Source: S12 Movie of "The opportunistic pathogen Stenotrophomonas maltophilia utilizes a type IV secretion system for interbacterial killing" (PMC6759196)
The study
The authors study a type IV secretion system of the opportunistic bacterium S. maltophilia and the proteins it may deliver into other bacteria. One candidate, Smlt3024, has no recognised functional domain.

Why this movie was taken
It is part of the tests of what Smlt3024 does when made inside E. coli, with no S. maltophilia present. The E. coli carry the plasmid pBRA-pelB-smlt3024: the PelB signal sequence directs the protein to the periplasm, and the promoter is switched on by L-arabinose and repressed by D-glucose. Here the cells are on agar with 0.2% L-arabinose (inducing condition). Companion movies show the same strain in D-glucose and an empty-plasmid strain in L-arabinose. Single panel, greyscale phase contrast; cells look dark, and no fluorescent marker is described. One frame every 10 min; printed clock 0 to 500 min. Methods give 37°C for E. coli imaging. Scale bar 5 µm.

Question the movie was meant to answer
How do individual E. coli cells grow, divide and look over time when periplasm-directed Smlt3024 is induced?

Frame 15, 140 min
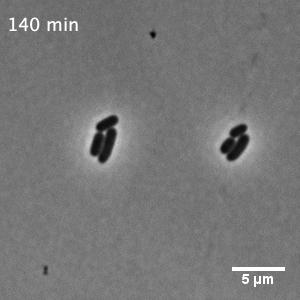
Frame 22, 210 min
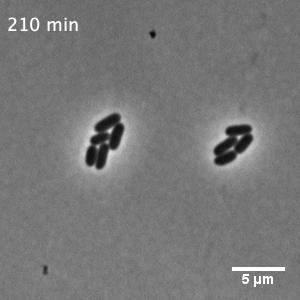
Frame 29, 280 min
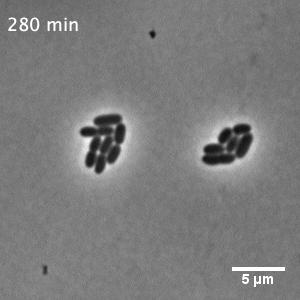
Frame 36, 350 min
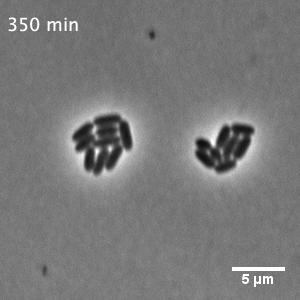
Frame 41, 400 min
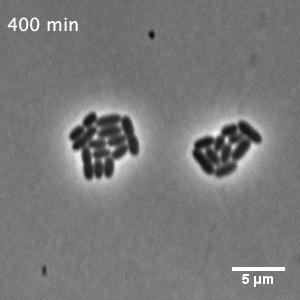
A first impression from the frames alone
One cell enters lasting growth arrest without lysis while touching neighbours keep dividing. Seen: the cell born near 110 min lengthens until about 190-200 min, then stays near 2.5-2.7 µm for about 300 min without dividing. It may even shorten slightly, although that is within length error. Its sister divides by about 200 min and the adjacent side cell elongates and divides. The cell stays a smooth rod on open agar, so crowding or local starvation is unlikely. Inference: it is dormant or intoxicated past a threshold, perhaps because of high Smlt3024 load, inherited damage or low energy.

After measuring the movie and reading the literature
Some toxin-making cells stop growing among dividing relatives
In one movie of E. coli making the bacterial toxin Smlt3024, four cells in two small colonies lengthened after birth, then stopped growing and stayed intact and undivided for about 130 to 310 minutes, to the end of the movie, while most of their relatives kept growing slowly and dividing; whether the toxin causes this is not tested.

What could not be shown comes first. Nothing here tests whether Smlt3024 causes the arrest. In the two control movies 11 of 11 cells I followed by eye divided, but at the rate seen in the toxin movie zero in 11 would happen by chance about a quarter of the time. The controls become too crowded to trace after 170-190 min, whereas every arrest in the toxin movie begins at about 190 min or later. Automated linking gave only five control pairs.

The observation itself is sound. The cell at the top of the larger colony, born near 110 min, lengthens from 1.9 to 2.9 µm by 190 min and neither elongates nor divides again through 500 min. Its sister divides at about 190 min and founds a growing sublineage.

The cell is not alone. The same measurement finds three more: the cell beneath it, stopping near 370 min, and two in the second colony, stopping near 260 and 360 min. All four were born on the pad, elongated by 29-60%, then stopped: 4 of about 32 births up to 290 min. Over a 30 min window they changed by -2 to +2%, while 14 of 14 cleanly matched neighbours gained 11-24%; two mis-split pairs were excluded. Over 10 min the groups overlap, so the claim rests on the longer window. Three of four are edge cells and interior cells divide, so crowding is a poor explanation.

Growing cells are also slow: colony area doubles in about 180 min, against 45-51 min in controls. The arrest therefore sits on top of a general slowing.

The paper says cells became smaller and slower but 'remained viable and continued growing and dividing for up to 8 h', citing this movie, and titles its figure 'stasis'. The passages read mention no arrested subset. Against my reading, its delivery experiment shows few non-dividing cells in every condition, not enriched by Smlt3024. One contacted cell in S13 stays undivided for 280 min, which is an anecdote.

The favoured but unproven explanation is that individual cells cross a tolerance limit for periplasmic Smlt3024. HipA has a described threshold giving mixed dormant and growing cells, so this is a new case of a known kind. Old-pole inheritance does not predict who stops (two of four). Intact death, export overload, and plasmid loss under antibiotic remain open. Decisive tests are tagged Smlt3024 per lineage, a viability dye, sparse controls followed for as many hours, and a shift to glucose.

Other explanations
1. Death with an intact envelope rather than dormancy (0.4 as the state of the cells): for, slight shrinkage of A and C and no regrowth; against, no abrupt loss of contrast or ghost. Open.
2. Export overload or aggregation from PelB overproduction, not toxin activity (0.2): no inactive-toxin control was imaged. Fig 4E rescue by periplasmic Smlt3025 argues for toxin activity in bulk growth, not for single-cell arrest.
3. Old-pole inheritance of aggregates: not supported as a rule; by eye A and B took the older pole of their mother, C and D the younger (2 of 4). Four cells cannot exclude a bias.
4. Plasmid loss plus antibiotic in the pad (0.1): Methods passages read list spectinomycin 'when appropriate'; the start of the microscopy Methods was not read.
5. Time on the pad or slow ageing of the pad (0.1): arrests begin at 190-370 min, after the traceable control window; but neighbours grow at the same time.
6. Crowding (0.05): 3 of 4 are edge cells and interior cells divide; B is interior.
7. Segmentation, focus or slow elongation: excluded for A over 300 min; for B and D the plateau is shorter (130-140 min).
8. Spontaneous non-growers unrelated to toxin (0.1): present in all four conditions of Fig 5C, although those were tagged at time zero at 28°C, whereas these four grew on the pad first.

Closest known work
Nearest opened for the phenomenon: PMC8705531 (passages). It describes a single-cell HipA study (Rotem et al. 2010, not opened) in which arrest needs a threshold level, giving mixed dormant and growing cells. Same logic; differs in a cytoplasmic kinase toxin with measured levels. Left as new: the mixed arrest-and-growth pattern, in 4 cells, for a periplasm-directed T4SS effector.
PMC6759196 (opened): same movie; average slowing called stasis; no arrested subset reported.
PMC11428644 (opened at passages): arabinose-induced HipA from P_BAD raises persisters and a non-culturable subpopulation; no lineage data in the passages read.
PMC3871593 (opened at passages): pBAD MukB overproduction gives delayed transient growth arrest; population level.
PMC8262851 (opened at passages): S. maltophilia TfcA and TfcB kill; nothing on Smlt3024 in the passages returned.
PMC3757081 and PMC13559789 (search summaries only): toxin-antitoxin bistability model; aggregation as a switch to dormancy or death.

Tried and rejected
First watershed passes split or fused cells, so merged masks were tracked and only good frames kept. Width and phase darkness dropped as halo- and focus-dependent. A check lost its printed output; a check failed on controls; its repeat gave only 5 control pairs, so control absence rests on inspection. Ten-minute elongation does not separate arrested from growing cells; 30 min does. Total-area doubling is approximate because masks fuse. Old-pole inheritance rejected as a rule. Shortening of arrested cells left as suggestive. The call budget did not allow hand-tracking of controls, S14, or the unread start of the microscopy Methods.

